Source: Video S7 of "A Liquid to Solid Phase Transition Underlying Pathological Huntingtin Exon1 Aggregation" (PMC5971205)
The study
The authors use fluorescence microscopy and electron tomography to examine the structure and material properties of huntingtin exon1 assemblies in mammalian cells, in yeast and in vitro.

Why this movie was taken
It is an in vitro test with no cells. Purified 25QP-GFP (huntingtin exon1 with 25 glutamines and the proline-rich region, fused to eGFP) forms micron-sized droplets when mixed with 10% dextran, a crowding agent. Droplets (200 µM protein, about 21°C) stood for 20 min, then buffer with 10% 1,6-hexanediol was added at 1 part to 2 parts reaction. Hexanediol is an alcohol that disrupts weak hydrophobic interactions and is used to tell liquid-like from solid-like material. Single grey channel: GFP fluorescence, brighter where there is more protein. One fixed field, time-lapse on a custom TIRF microscope. The printed clock runs from 0.00 to 8.08 s, about 0.08 s per frame; the moment of addition on this clock is not stated. No scale bar; the pixel size of this file is unsure.

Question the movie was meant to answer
What happens to the droplets, and to the distribution of the fluorescent protein, when hexanediol is added?

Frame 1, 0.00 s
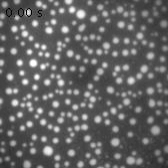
The huntingtin exon1 protein has separated into two coexisting phases: round droplets rich in 25QP-GFP, and a surrounding solution that still glows faintly because some protein remains dissolved. No cell machinery is present, so the fusion protein's own weak contacts must hold the droplets together, probably many short-lived ones. They may involve the polyglutamine and proline-rich stretches, but the GFP tag probably helps too: in other work a red fluorescent tag let 25-glutamine exon1 form droplets under crowding, while the untagged protein did not (PMC10825056). Dextran takes up volume and so favours condensation. Twenty-five glutamines is below the disease threshold of roughly 36, and no fibres or spiky aggregates project from the droplets here.

Nearly every droplet has a smooth, circular outline despite a wide range of sizes, as expected if surface tension shapes a liquid. One elongated body may be two droplets merging, but several close neighbours remain distinct, and a single frame cannot show whether they would fuse. A round droplet could also have hardened after forming, during the 20-minute wait, so shape alone does not settle its material state.

Hexanediol tests that. If weak, reversible hydrophobic contacts hold the protein, it should escape into solution, dimming the droplets and brightening the surroundings; a solid network should resist. At this moment the droplets are intact and sharply partitioned, with no sign of dissolution. The brightness gradient across the field probably reflects uneven illumination rather than differences in protein concentration.

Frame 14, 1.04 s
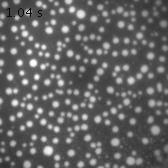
The droplets are behaving as liquids: 25QP-GFP droplets that touch are fusing and rounding up within a second. One small pair, separate at the start, was joined by a neck within 0.16 s, became an oval by about 0.3–0.5 s and was nearly round by 0.9 s. Surface tension probably drives this by shrinking the shared surface, while the droplet's viscosity slows it. That requires protein molecules to break and re-form contacts quickly enough to flow past one another.

The elongated body noted earlier has relaxed nearly to a circle, consistent with a late-stage merger. Another pair is now a single oval, and two more have just bridged. This argues against hardening during the 20-minute wait, at least for these droplets. Many close neighbours still stay apart, perhaps because they have not touched.

Almost everywhere, droplets and surrounding solution keep their brightness contrast, so hexanediol has probably not reached most of the field. In the extreme edge of one corner, a faint haze has filled the space between droplets since about 0.96 s; this may be the first sign of its arrival.

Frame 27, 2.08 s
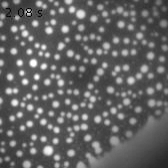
25QP-GFP droplets are now losing their identity along a front that probably marks the arriving hexanediol. The front enters from one corner by about 1.2 s and has consumed that corner by 2.08 s. Behind it the protein is spread in a continuous glow, dimmer than the droplets but brighter than the original solution near the edge and fading further back, as if released protein is diluting into the added buffer.

Each droplet goes quickly once reached: a large one stays round until about 1.6 s, dims and broadens as the edge touches it, then is a mere bulge by 1.92 s. Hexanediol probably weakens the contacts holding the protein together, so its molecules disperse. Diluting the protein and dextran could contribute, and the sharp edge may mean droplets first merge into a protein-rich layer there.

Ahead of the front, droplets keep their contrast and still fuse, including a cluster of three, so the effect is local.

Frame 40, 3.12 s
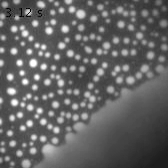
The front of disassembly keeps advancing, crossing roughly another sixth of the field in about 1 s, so that about a quarter has now lost its droplets, with no intact droplets or persistent clumps behind. Droplets ahead barely move, so they are being consumed where they sit, not swept away by flow. Many dim and broaden during the last half second before contact, then become bulges that flatten into the edge within about 0.2–0.3 s. Their summed signal does not fall as they dim, so the protein has probably not yet left; hexanediol diffusing slightly ahead may swell and loosen the droplets, though slight defocus would look similar.

The largest droplet near the front stays distinct until about 2.96 s, then opens into the edge by 3.12 s as a bright bulge spreading backward. This strengthens the idea that droplets first coalesce with a continuous, probably hexanediol-softened layer, from which 25QP-GFP disperses; the signal fades steadily behind it. Dilution may contribute.

Pairs fuse just before being engulfed, but others far ahead also fuse, so fusion itself does not require the front.

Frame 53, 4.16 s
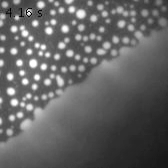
The advancing front has now dispersed the droplets over about half the field, and at this display contrast it leaves no obvious fibres, shells or granules. The 25QP-GFP assemblies there therefore had no droplet-sized core that resisted the treatment. Its pace is the same as in the previous second, about a sixth of the field's span per second; this hints that inflowing buffer helps carry the hexanediol, since diffusion alone would usually slow.

Droplets still behave as liquids until they are consumed. One neighbouring pair near the edge fuses into a rod by 3.28 s, widens to an oval by 3.44 s and is gone by 3.68 s. Farther ahead, another pair has joined into a pear shape, and older mergers have rounded up.

Droplets about to be reached dim and widen, yet the solution between them does not brighten, so massive protein release ahead of the front is unlikely. Instead, droplets open into the continuous layer as bulges, and their bright patches smear out behind. The glow fades toward the first-treated corner, probably through mixing and dilution, although uneven illumination contributes.

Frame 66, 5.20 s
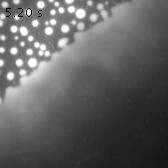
The front has now dispersed droplets over about three-quarters of the field without slowing, and 25QP-GFP continues to spread out as it passes. A few very faint, fixed specks are now visible in the first-treated region; they could be traces on the glass or tiny residues, and hold little protein.

Since about 3.5 s the untouched droplets and the solution between them have brightened together, by about a third by now, while the brightness of the whole picture stays level. The display is probably being rescaled, so absolute changes in glow no longer report protein. Relative to untouched solution, the first-treated corner has fallen to roughly a quarter of its starting average and is levelling off.

The glow behind the edge still records how much protein each area supplied. A droplet-poor gap leaves a dim patch from about 4.48 s, while large droplets leave bright smears. That patch stays nearly in place while blurring, so sideways flow in the imaged layer is probably weak. This qualifies my inflow idea: any stream probably runs above this layer, with hexanediol reaching down from it.

Ahead of the edge, a pair bridges by about 4.6 s and is a compact oval by 5.20 s, so untreated droplets remain liquid. The largest droplet is still round right beside the edge, although display saturation would hide modest dimming.

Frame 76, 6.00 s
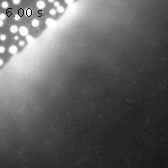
The front keeps its pace and has now dispersed the 25QP-GFP droplets over about nine-tenths of the field. It leaves a band that looks brighter than before, but untouched droplets and solution have brightened too, to roughly 1.6 times their starting level, so display rescaling explains most of this. Allowing for that, the fresh band is about as bright on average as the droplets plus solution it replaced, as it has been since about 2.6 s. The protein therefore seems first to spread out in place, and to thin only afterwards.

The layer takes up droplets by coalescence. In a cluster of four, three have joined each other and the edge by 5.36 s, form one bulge by 5.44 s, draw in the fourth by 5.60 s and have flattened by 5.76 s. The largest droplet opens into the edge at about 5.36 s; another large one, farther along, merges with a neighbour and the edge at 5.60 s, then smears into the band by 6.00 s. Droplet protein can therefore flow into the layer, which still holds much protein at its margin.

These droplets look bright until contact, but the display is saturated, so any dimming or swelling beforehand would be hidden. Untouched droplets hardly move. Faint specks remain behind, with no visible droplet-sized residue.

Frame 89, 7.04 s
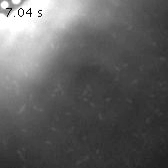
Hexanediol has probably now dispersed almost all the 25QP-GFP droplets in the field, leaving only two whole ones in the last corner. Coalescence again comes first: an oval droplet gains a neck to the edge by 6.16 s, opens into it by 6.32 s, and by 6.56 s has pooled with neighbours into a broad, bright bulge that flattens by 6.88 s. The margin is now as bright as the droplets on this saturated display, so how concentrated the newly released protein is there cannot be read; brighter illumination in this corner adds to it.

Far behind the front the glow appears to rise, but the last untouched solution has brightened at least as much, to roughly twice its starting level. Relative to that solution, the first-treated area has stayed nearly flat, so there is no good evidence that protein is returning there. By the same comparison, the light from the whole imaged layer has fallen by about half or more; protein has probably been diluted and has spread upward out of this layer.

Small, short specks stand out more clearly and stay in the same places, which makes noise unlikely for many of them. They lie at former droplet positions about twice as often as chance would give, so many are probably protein left on the glass beneath droplets, or tiny assemblies that resisted. They hold little of the protein, and most of it has dispersed.

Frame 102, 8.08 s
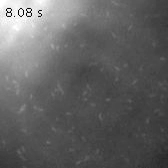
The last 25QP-GFP droplets are gone: one of the remaining two is lost to the edge by 7.20 s and the other by about 7.36-7.52 s, so the field no longer holds two visible phases. The protein now evens out as a solution. The area crossed late was nearly four times as bright as the first-treated area at 7.20 s and is about two and a half times as bright now; because this ratio survives overall rescaling, the levelling is real, as expected if released protein spreads by diffusion and mixing. The brightening of the far side on its own cannot be read as protein arriving, since the display is rescaled and no untouched droplet remains for comparison. No droplets re-form.

Short specks, fixed in place, become clearer, partly as the glow that hid them fades and the display brightens. Some are elongated. They may be adsorbed protein or small resistant assemblies; in the same study's video of untreated 25QP-GFP, fibres grow from such droplets over minutes, so short fibres already present before treatment are possible.

Together, rapid fusion and near-complete dispersal support liquid droplets held by weak, reversible contacts. Hexanediol is the likely cause, but the added buffer also dilutes the protein, and probably the dextran; this movie has no buffer-only control to separate the two.

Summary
Weak contacts between 25QP-GFP molecules, favoured by dextran crowding and probably by the GFP tag, keep dense droplets alongside a dilute solution. At 0.00 s these droplets are mostly round. Touching droplets fuse: one small pair forms a neck by 0.16 s and is nearly round by 0.9 s, so protein inside can rearrange quickly and surface tension probably drives the rounding.

From about 1.0 s a front, probably the arriving hexanediol buffer, enters from one corner. It crosses about a sixth of the field's span each second, disperses droplets over about half the field by 4.16 s and nine-tenths by 6.00 s, and the last are gone by about 7.52 s. Untreated droplets barely move and keep fusing. In the last half second before contact many dim and broaden, then open into a continuous layer as bulges that flatten within a few tenths of a second. Just behind the front the glow is about as bright on average as the droplets plus solution it replaced, so protein first spreads in place; farther back it thins to about a quarter of the starting average. At 8.08 s the protein is still evening out, no droplets have re-formed, and only faint, fixed specks stand out from the diffuse signal.

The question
After the treatment front arrives, the droplets lose their boundaries and their protein spreads into a continuous, initially uneven glow. The movie shows this clearly: intact droplets at 0.00 s, local loss at 2.08 s, droplets and dispersed protein side by side at 4.16 and 6.00 s, and no droplets at 8.08 s. Rapid fusion before contact independently supports a liquid state.

The cause is only partly answered. Hexanediol probably weakens the protein's contacts, but the added buffer also dilutes protein and probably dextran, and there is no buffer-only control. The display also appears rescaled to a nearly constant average brightness: untouched droplets and solution brighten together, about twofold by 6.4–7.0 s. The late rise in glow behind the front is therefore not evidence of returning protein. Corrected for this, light from the imaged layer falls by about half or more, probably through dilution and spread out of the layer, so total protein and complete dissolution cannot be measured here.

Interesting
1. Droplets join the front before dispersing (5.36–5.76 s and 6.16–6.88 s), and many dim and widen just beforehand without losing summed signal. They may swell and soften as hexanediol enters, though slight defocus is possible. The coalescence and broadening are clear; the swelling and the composition of the margin are guesses. Labelled dextran, a tracer dye in the buffer and faster confocal imaging in depth would test this.

2. Short, fixed specks remain at 8.08 s, some elongated, and they lie at former droplet positions about twice as often as chance would give. They could be protein adsorbed to glass under droplets or small hexanediol-resistant assemblies; in the same study's video of untreated 25QP-GFP, fibres grow from droplets over minutes. I am confident that many are real, moderately so about their link to droplets, and not of their nature. Passivated glass, a GFP-only control, an amyloid dye and electron microscopy of droplets of different ages could separate these.

3. The front advances at a steady pace, within a few per cent from start to finish, while droplets ahead stay in place. Buffer flowing above the imaged layer may deliver hexanediol from overhead, with droplets perhaps held on the glass. The pace is clear, the mechanism uncertain. Tracer beads, depth imaging, and matched buffer with and without hexanediol in a flow chamber would test it.

